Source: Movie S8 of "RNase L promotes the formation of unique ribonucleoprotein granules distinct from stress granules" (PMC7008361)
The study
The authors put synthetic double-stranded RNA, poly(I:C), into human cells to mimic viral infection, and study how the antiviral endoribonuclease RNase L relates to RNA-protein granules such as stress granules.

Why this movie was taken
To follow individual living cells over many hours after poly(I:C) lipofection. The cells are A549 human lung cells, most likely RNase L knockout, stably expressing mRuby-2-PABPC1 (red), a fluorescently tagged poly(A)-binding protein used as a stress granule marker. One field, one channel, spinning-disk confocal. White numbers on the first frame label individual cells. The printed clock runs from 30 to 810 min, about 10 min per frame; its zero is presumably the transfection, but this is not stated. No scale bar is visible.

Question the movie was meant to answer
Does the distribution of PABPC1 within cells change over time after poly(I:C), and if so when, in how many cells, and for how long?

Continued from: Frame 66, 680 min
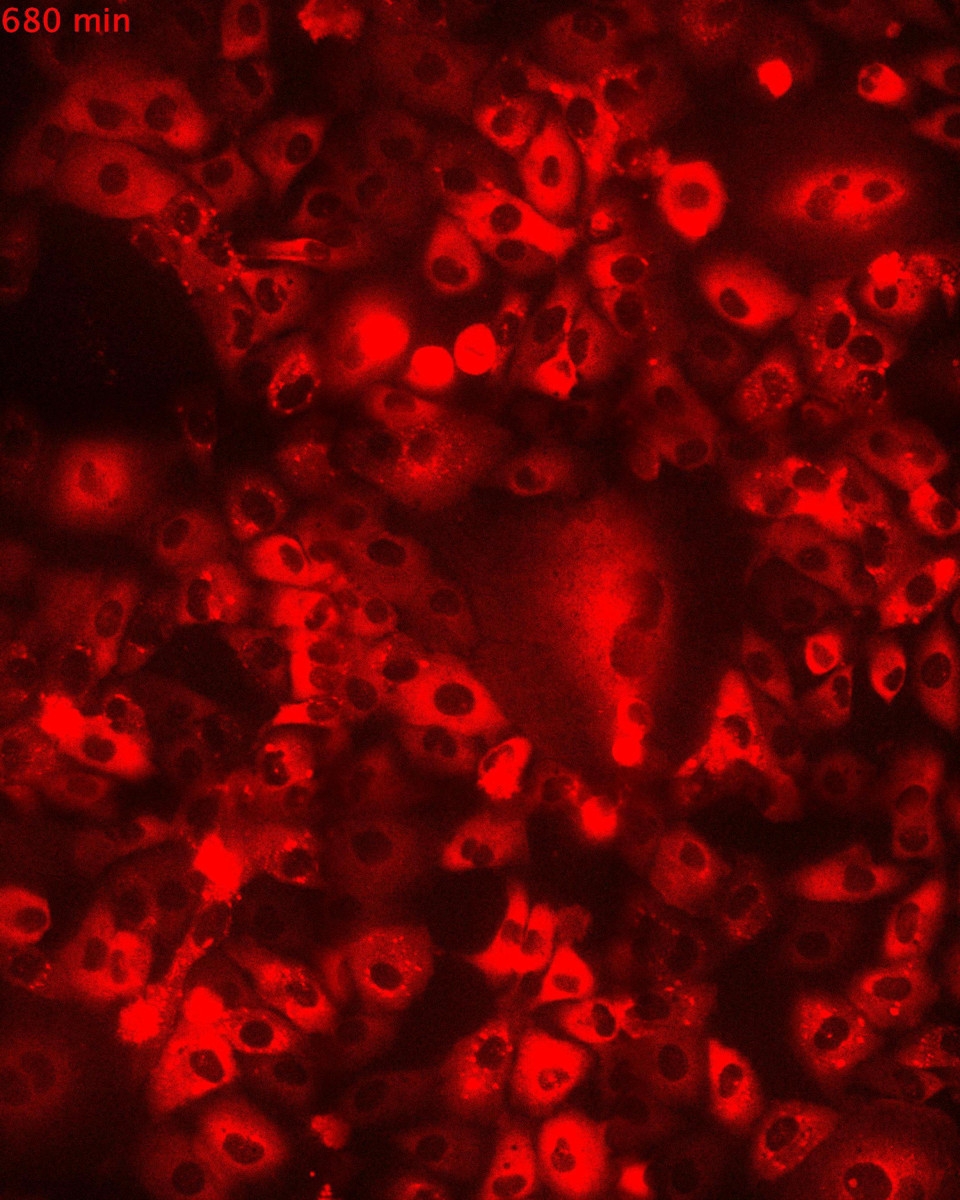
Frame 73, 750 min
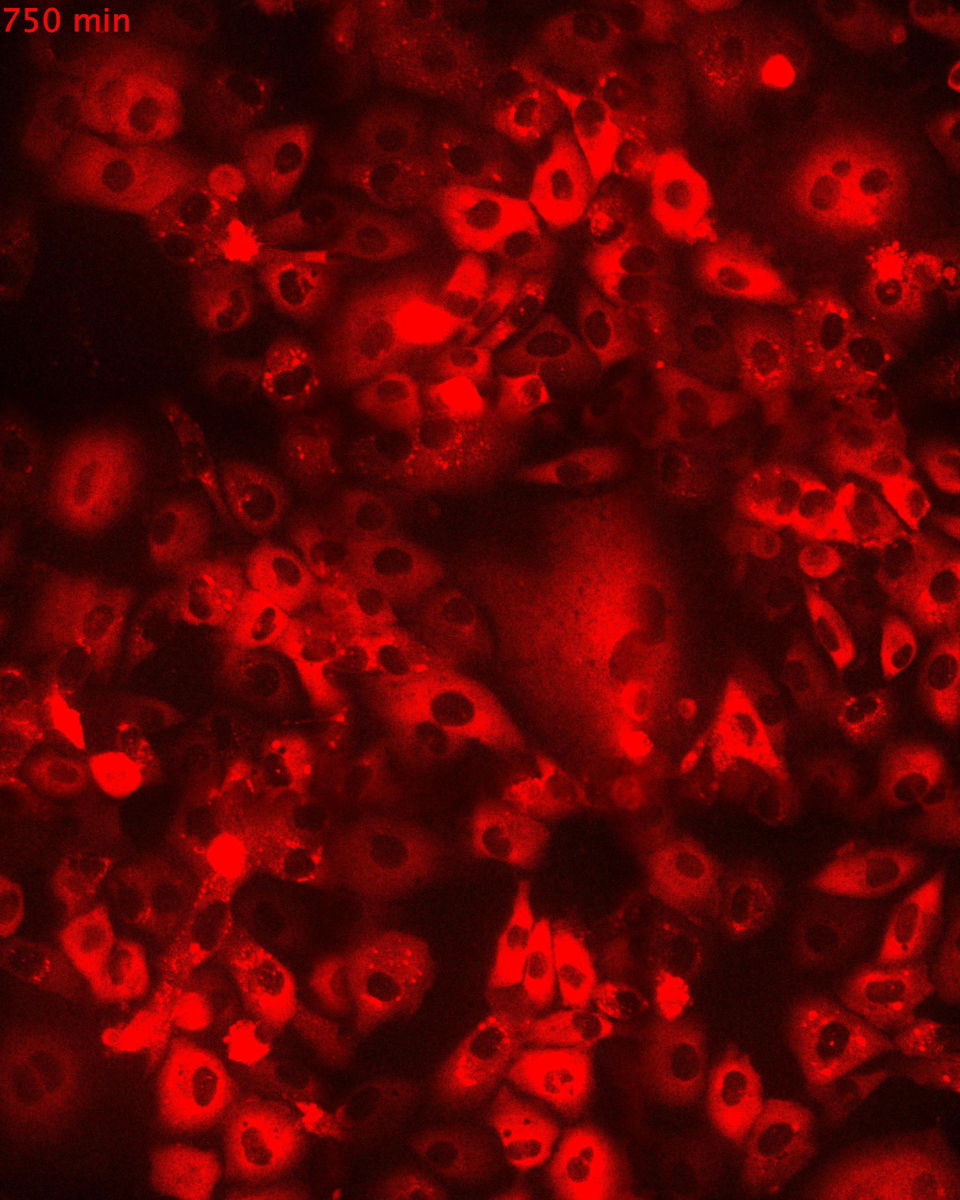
Cell death now takes some cells that carried PABPC1 foci, while other responders hold their granules. The dim, granular cell at the upper-left sheet edge retracts at 690 min and collapses into a compact, blebbed mass by 700 min. A speckled cell below the central giant becomes ragged by 730 min and clumps by 750 min. Prolonged dsRNA signalling and translational arrest may favour apoptosis, but a cell without visible granules also died earlier, so granules look neither necessary for death nor protective against it.

The broad cell above and to the left of the giant still has coarse perinuclear foci, about 300 min after onset, and the two first responders on the lower left are still granular about ten hours after theirs. Both giants remain smooth with no sign of reassembly, and a small cell at the lower right loses most of its foci by 740-750 min. Cells therefore differ greatly in how long repression lasts, perhaps through the balance of PKR against PP1. Intact granular cells keep PABPC1-poor nuclei.

The metaphase-like cell beside the bright pair divides by 700 min and its daughters flatten. A smooth upper-left cell shows a similar plate at 730-740 min, so division still continues.

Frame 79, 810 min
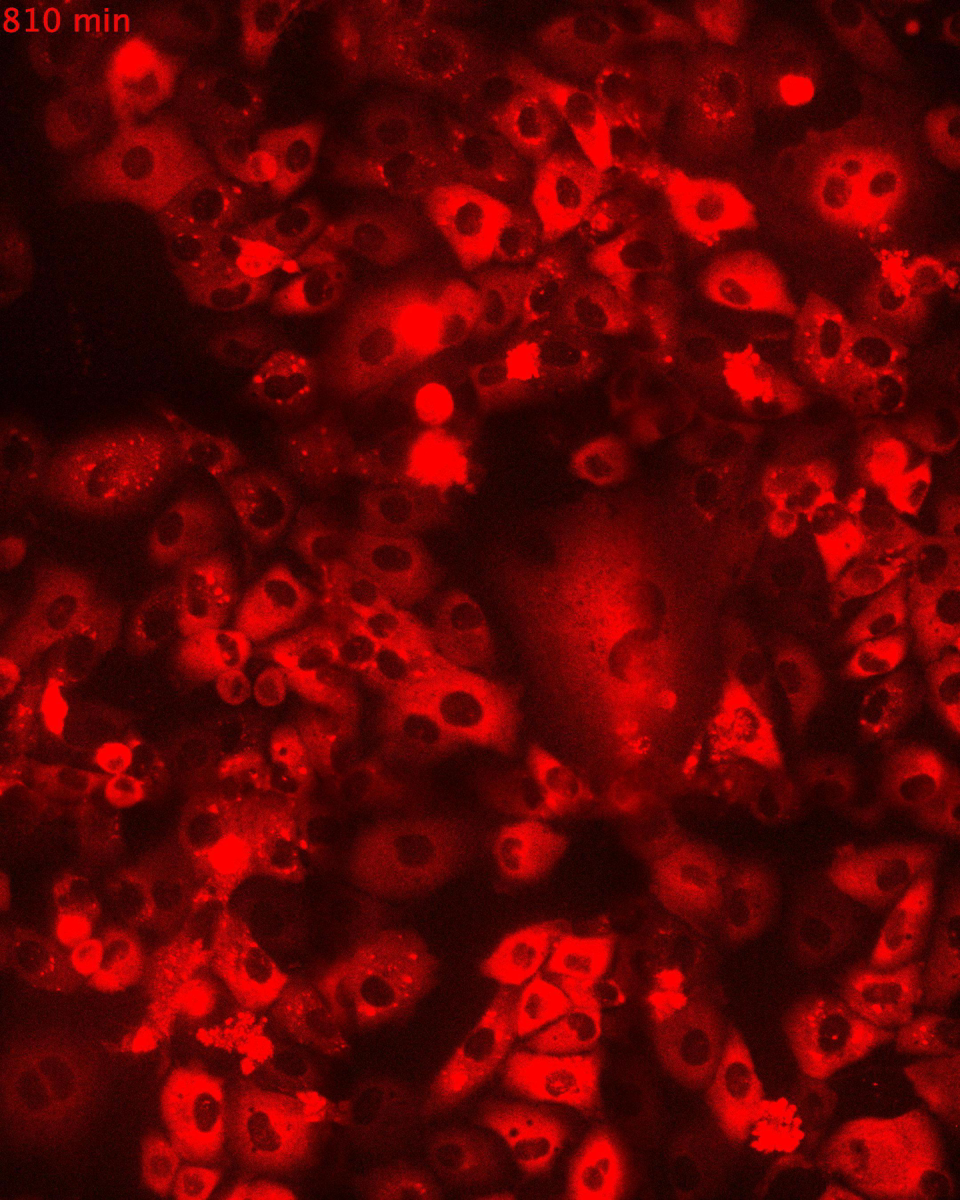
Cell death now overtakes several responders, while stress granules still form elsewhere. The broad cell above and to the left of the central giant keeps its PABPC1 foci through 770 min, then collapses into a blebbed mass by 780 min, ending a granule phase of about 330 min. Others follow a different order. One farther right loses its perinuclear foci by 770-780 min, stays smooth at 790 min, then blebs at 800 min and condenses. The small lower-right cell whose foci faded earlier is smooth from about 760 min and blebbed at 810 min. In the upper left a blebbed mass appears at 770 min, probably the cell that became smooth at 610 min. Losing granules therefore need not mean lasting recovery; renewed translation might even allow death proteins to be made, though that is a guess.

A large oval cell at the left, smooth through 750 min, becomes granular by 770 min and stays so, about 11 h after the first cell to show foci. Those first responders in the lower left are still granular. Both giants remain smooth, and intact granular cells keep PABPC1-poor nuclei.

Several smooth cells still divide by 780-800 min. Across the movie, PABPC1 condensation is asynchronous, ranges from hours to most of the recording, and is reversible in some cells.

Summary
Cytosolic poly(I:C) is known to activate PKR. PKR phosphorylates eIF2α, translation initiation stalls, and untranslated mRNPs condense with G3BP1, carrying PABPC1 into stress granules. PP1, directed by induced GADD34 or by the largely constitutive CReP, can reverse this by dephosphorylating eIF2α (PMC10743859). Only PABPC1 was visible here, so the upstream steps are inferred.

PABPC1 stayed smooth and cytoplasmic in nearly all cells through about 160 min. Fine specks appeared in one cell at 100-110 min and in a second by 150-160 min, and clear granules formed in a few cells by 180-210 min. Recruitment then continued cell by cell, with some onsets as late as 770 min. In most of the largest cells, many fine foci appeared within a frame or two (260 and 440-450 min) and then became fewer and brighter, as expected for cooperative condensation and coarsening. The central giant cell lost its foci by 510-520 min, a large lower-right cell by about 500 min, an upper-left cell by 610 min and the upper-right giant by 670-680 min; neither giant visibly reassembled them. Other cells kept granules to the end or died. Intact granular cells kept PABPC1-poor nuclei apart from occasional bright spots inside the nuclear outline, which fits absent RNase L activity; in one of the paper's companion movies PABPC1 fills many nuclei by 260 min. Smooth cells divided throughout.

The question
Yes: PABPC1 redistributes from diffuse cytoplasm into cytoplasmic foci, but asynchronously. The 30 min frame shows the baseline, 260 and 400 min show assembly and persistence, and 610 and 810 min show loss in some cells alongside new assembly in others. In the larger cells that lost foci, episodes lasted about 150-250 min. One ended in death after about 330 min, and the first two responders remained granular for more than 600 min, to the end of the recording.

The movie answers clearly whether and roughly when, but only partly how many and for how long. Responders grew from a few cells to many, yet smooth cells remained at 810 min. I did not count cells, because they move, divide and vary in brightness, and thick cytoplasm can hide foci. It cannot establish genotype. Another companion movie of PABPC1 cells also shows granules without widespread nuclear import and stands eighth in the file order, the expected place for the single RNase L knockout, so the RNase L and GADD34 double knockout is at least as likely here. If so, the granule loss seen here needs no GADD34.

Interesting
1. *Timing differs between close neighbours yet coincides in distant cells.* A cell adjoining the central giant lagged it by about three hours, but then condensed at 440-450 min together with two other large cells far away. One of two probable sisters also condensed while the other stayed smooth. Unequal poly(I:C) or PKR could explain the lag, and a secreted signal such as interferon the coincidence, unless it is chance. I am sure of the times, less so of kinship. Labelled poly(I:C), lineage tracking, an ATF4 reporter and interferon-receptor blockade would test this.

2. *Divisions were noticed in smooth cells, not granular ones.* Translational arrest may block mitotic entry, or mitosis may dissolve granules. Confidence is low, since rounding hides foci and I did no systematic count. Tracking with a cell-cycle reporter, with and without ISRIB, could separate these.

3. *Loss of granules sometimes precedes death.* Three cells lost their foci and then blebbed about 20-60 min later (550, 800 and 810 min), and a fourth probably did so after about 160 min. Others died while still granular (700 and 780 min), and one without visible granules (640 min). Granules therefore seem neither necessary for death nor reliably protective, and their loss is not proof of recovery. Confidence is moderate; live caspase and translation reporters in G3BP1/2-deficient and PKR-deficient cells would test the order and cause.

